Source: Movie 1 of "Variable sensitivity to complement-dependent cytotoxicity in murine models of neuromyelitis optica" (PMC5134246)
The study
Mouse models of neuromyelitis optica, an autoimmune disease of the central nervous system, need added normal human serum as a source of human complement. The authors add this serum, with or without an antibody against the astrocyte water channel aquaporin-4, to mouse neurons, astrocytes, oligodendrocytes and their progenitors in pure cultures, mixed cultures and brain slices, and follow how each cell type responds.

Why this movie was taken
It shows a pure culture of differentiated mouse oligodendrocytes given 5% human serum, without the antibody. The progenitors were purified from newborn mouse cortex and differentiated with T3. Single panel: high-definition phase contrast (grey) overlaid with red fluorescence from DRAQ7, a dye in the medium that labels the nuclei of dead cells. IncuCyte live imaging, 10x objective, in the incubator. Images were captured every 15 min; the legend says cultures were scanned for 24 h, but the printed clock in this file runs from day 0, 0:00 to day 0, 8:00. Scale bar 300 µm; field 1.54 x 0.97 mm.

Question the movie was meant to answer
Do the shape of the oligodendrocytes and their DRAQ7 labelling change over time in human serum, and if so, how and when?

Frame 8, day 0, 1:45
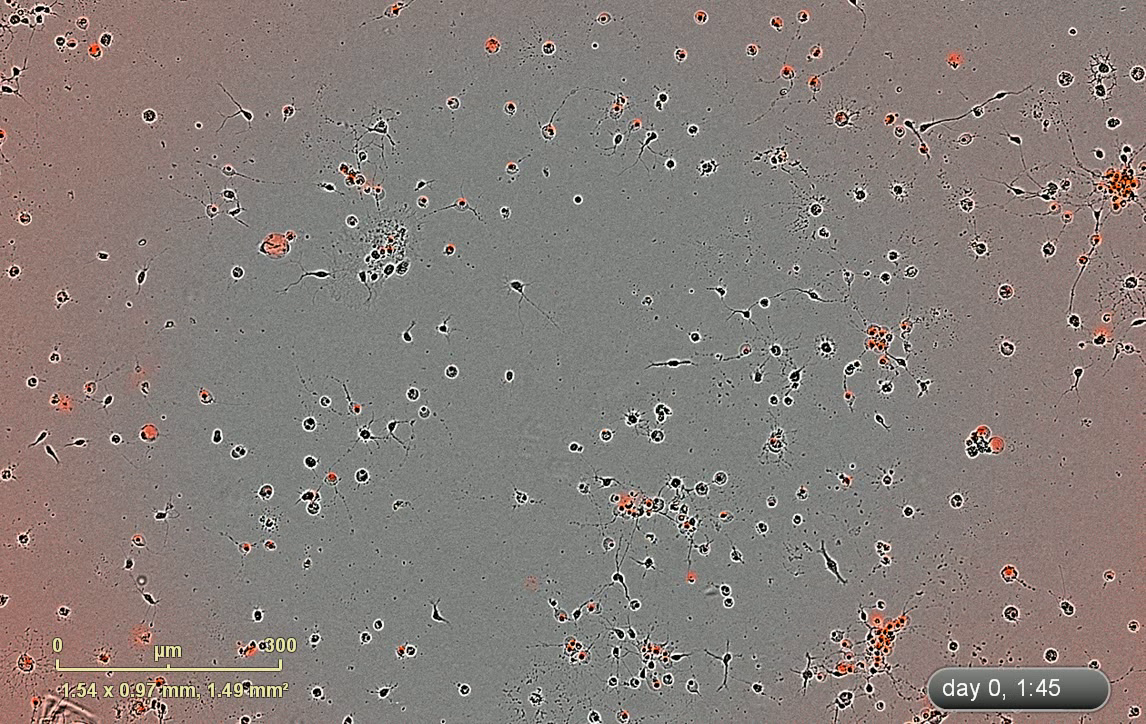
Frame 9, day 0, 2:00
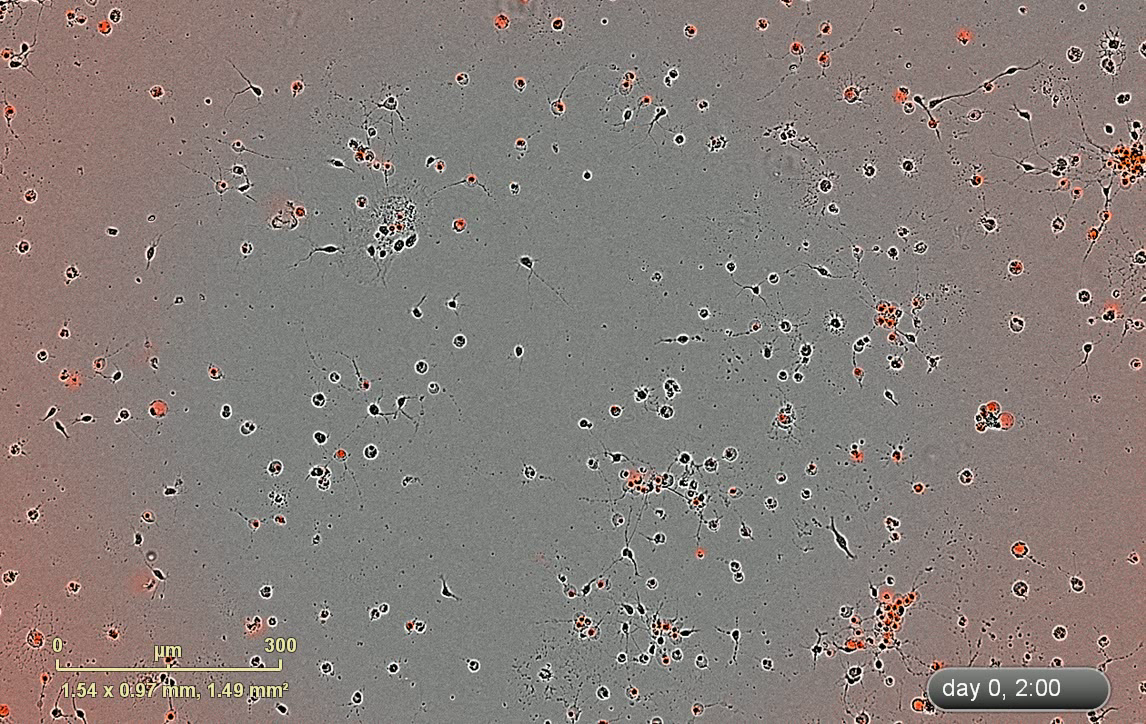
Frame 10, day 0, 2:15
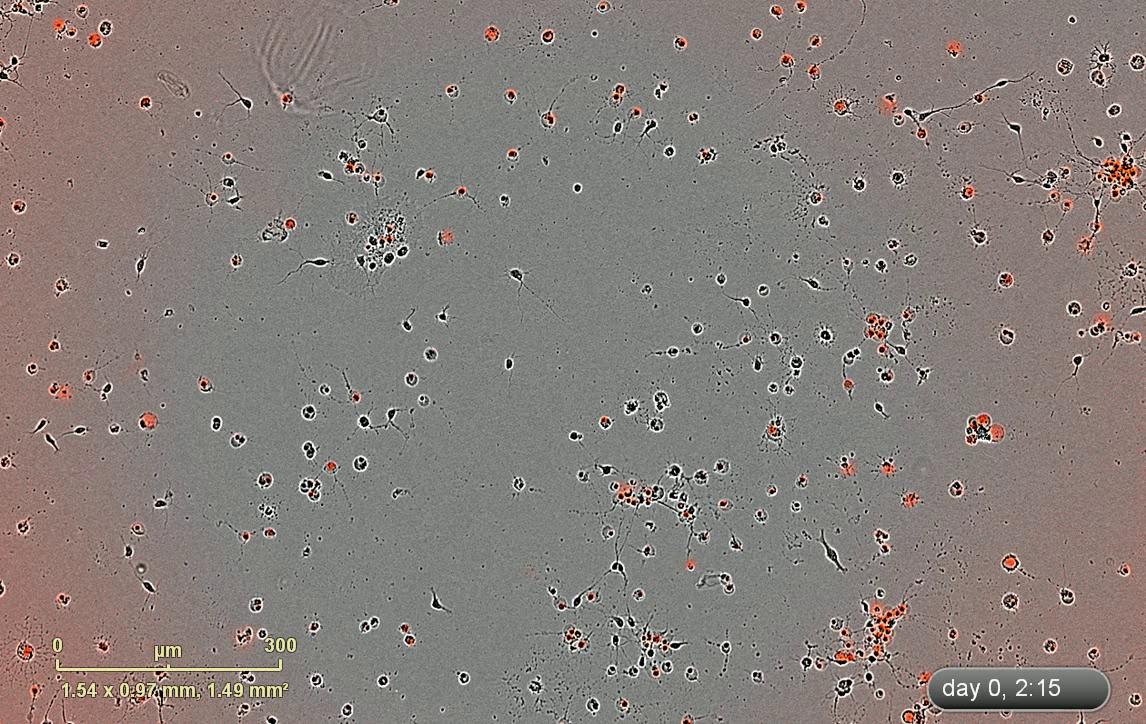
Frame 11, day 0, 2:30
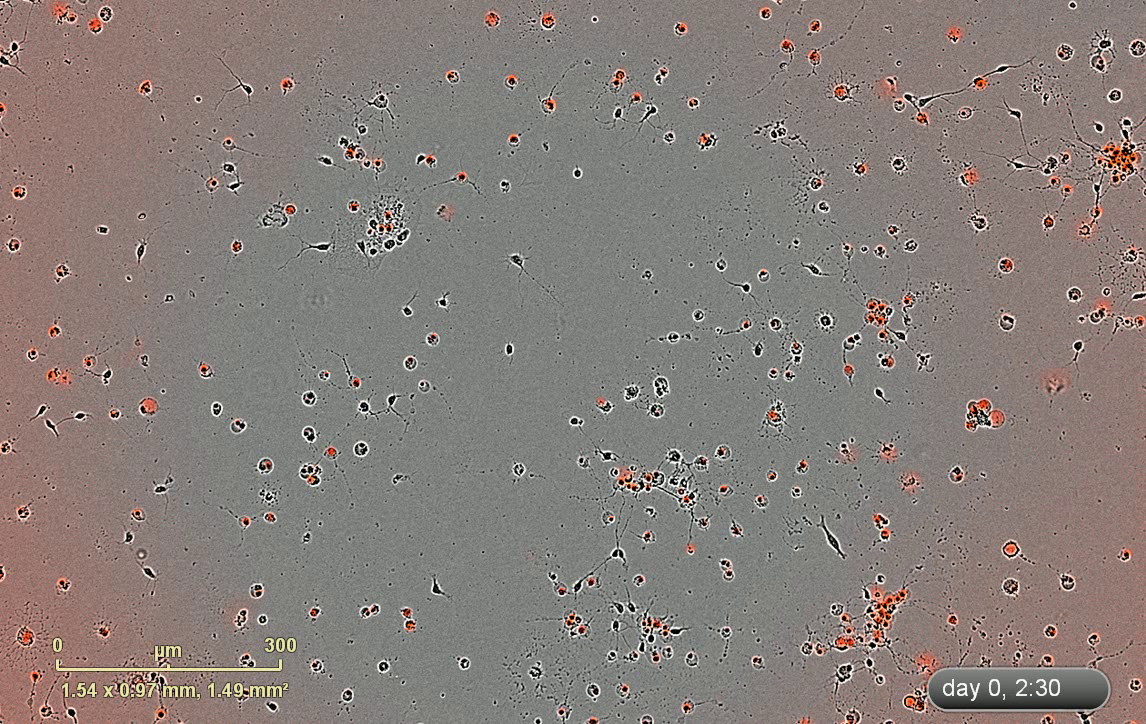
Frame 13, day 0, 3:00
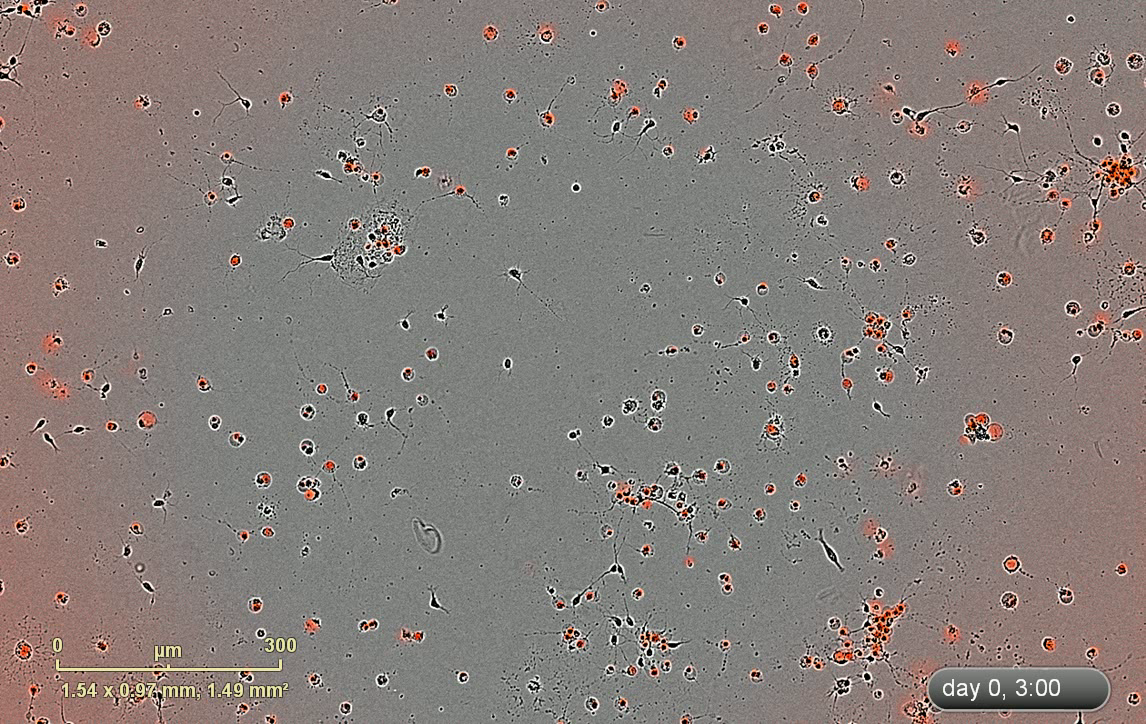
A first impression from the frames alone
Two nuclear fates after dye entry: dispersal within about 15-30 min, or a compact labelled nucleus held for hours. In the frames, the star-shaped cells and their neighbour take up DRAQ7 around 2:00, turn hazy by 2:15-2:30 and then fade. The nearby pair repeats this from 2:15 to 3:00. Neighbouring radial cells that rounded by 0:45-1:00, including the broad granular cell, stay compactly labelled to 4:00. Several dispersers still had short arms when dye entered, while several compact ones had rounded long before. The rule is not absolute: the persistent radial cell keeps its fringe and a compact nucleus to 8:00. My inference is that nuclear fate depends on cell state or maturation (early rounding, swelling, chromatin compaction) or on local exposure to nucleases, since the dispersers lie close together. The background mentions only DRAQ7 labelling, not two fates, and fast dispersal biases death counts.

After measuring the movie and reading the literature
Dead cells' nuclei spread into clouds in serum
In human serum, 28 of 103 newly dye-labelled mouse oligodendrocyte nuclei lost their compact label by four hours, 23 of them by spreading into a faint cloud; some nuclei already dead at the first frame did the same, which hints at an outside action of the serum, but no serum-free movie exists to test this.

The main test is missing: no movie shows dead cells without active serum, so what follows establishes an event, not its cause.

The event is real. In the lower right, three cells take up DRAQ7 around 2:00 and their nuclei spread into haze by 2:30; a pair below repeats this from 2:30 to 3:00. The bright core falls while red over a wider disc stays level (23939 then 23860 for one of the pair). The remnant stays sharp in phase with the cloud beside it, so neither bleaching nor focus explains it. A neighbour at 808,482 stays compact to 8:00.

Across the field, 28 of 103 newly labelled nuclei lost over 40% of core by 4:00; 23 of the 28 kept the wider signal, and five did not. Two hours after entry, 14 of 54 retained less than 0.6 and 40 more than 0.8, with none between. That gap resembles two fates, but the delay ranges from 0.5 to 2 h with a fairly flat hazard, so I read one abrupt event with variable delay. After 4:00 detachment obscures the outcome: 32 of 73 compact nuclei had lost core at their site by 5:00.

The first reader suggested maturation or exposure to nucleases. Arms at 0:30 do not predict dispersal, and dispersers are not significantly clustered, though only 12 dispersed nuclei enter that test. OPC cultures show the same clouds. Nuclei already labelled at 0:00 lost over half their core in two frames in 17 of 27 OL and 17 of 24 OPC cases, but strict spreading with conserved signal was 6 of 27 and 9 of 24, and 10 and 7 did not lose half. This favours an outside action over a death programme, without proving it. Dispersers gain dye more abruptly (AUC 0.91), a measure partly biased because compact nuclei are still brightening.

The nearest known result, PMC4047901, found human serum DNase I dividing late apoptotic cells into DNA-high and DNA-low groups, yet primary necrotic cells resisted. Physical expulsion of chromatin therefore remains a strong rival. What is new is only the time-lapse view in oligodendroglia and its caution for counting.

In the parts I read, including Fig 1, the paper does not report dispersal. It sorts dead neurons from astrocytes by nuclear area and brightness, and Fig 4c shows dead neurons falling after 1.5 h; a link to dispersal is inference. Co-culture evidence is weak: 21 of 95 and 18 of 197 nuclei lost half their core in three frames. Decisive test: heat-inactivated serum, or serum with G-actin or aprotinin, over already labelled dead cells.

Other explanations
1. Physical chromatin swelling or expulsion after rupture, no enzyme. For: spreading in 15-30 min with conserved signal, red to one side of the remnant; faster than the 45 min in PMC4047901. Against: pre-dead compact nuclei also spread (6/27, 9/24), unless disturbed by the medium change. About 30%, not separable here.
2. Cell state or maturation sets two fates. For: dispersers lost more arms between 0:30 and entry (AUC 0.87, confounded by later entry), and the 2 h retention gap. Against: starting arms uninformative, OPCs and pre-dead nuclei do it too. No maturation marker, so not excluded. About 12%.
3. Lift-off or focus: true of some tracks (120, 157, 89, 132), not the named cells. About 3%.
4. Bleaching or display as main cause: bleaching rejected by conserved wide signal in 23/28; clipping inflates disappearance in the centre. About 5%.

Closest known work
PMC4047901 (opened), nearest: normal human serum splits late apoptotic/secondary necrotic Jurkat cells into 7AAD-high and 7AAD-low; heat-sensitive, blocked by G-actin (serum DNase I), seen from 45 min, a subset still high after 5 h. Same: serum-dependent loss of dead-cell DNA label, two populations. Differs: flow cytometry, not neural, not complement-killed, and primary necrotic cells resisted.
PMC3219388 (opened): plasma FSAP binds apoptotic and necrotic cells and releases nucleosomes from late apoptotic cells; biochemical.
PMC11294570 (opened): review; serum DNase1 and plasminogen break down necrotic chromatin.
PMC7387414 (opened): instant chromatin discharge in protein-free medium, prevented by serum; physical rival.
PMC6980413 (abstract only): trypan blue makes dead cells diffuse. PMC6138659 (abstract only): chromatin swelling in NETs.
Left as new: only the time-lapse view in serum-killed oligodendroglia of a delayed, rapid spread, and its caution for DRAQ7 counts.

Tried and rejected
Starting shape as predictor: not supported. Arm loss before entry AUC 0.87: confounded by later entry. Clustering p=0.12 (0.16 stratified). Ring v centre 9/28 v 3/26, Fisher p=0.10: not claimed. Focus and bleaching rejected for the named cells. Gallery check removed floaters, a padded-edge track and duplicates. Shape was an automatic dark-pixel index, not hand scoring, and classes rest on 12 dispersed nuclei. Co-culture + serum tracking unreliable. Not run: serum-free comparison (no movie), maturation markers.

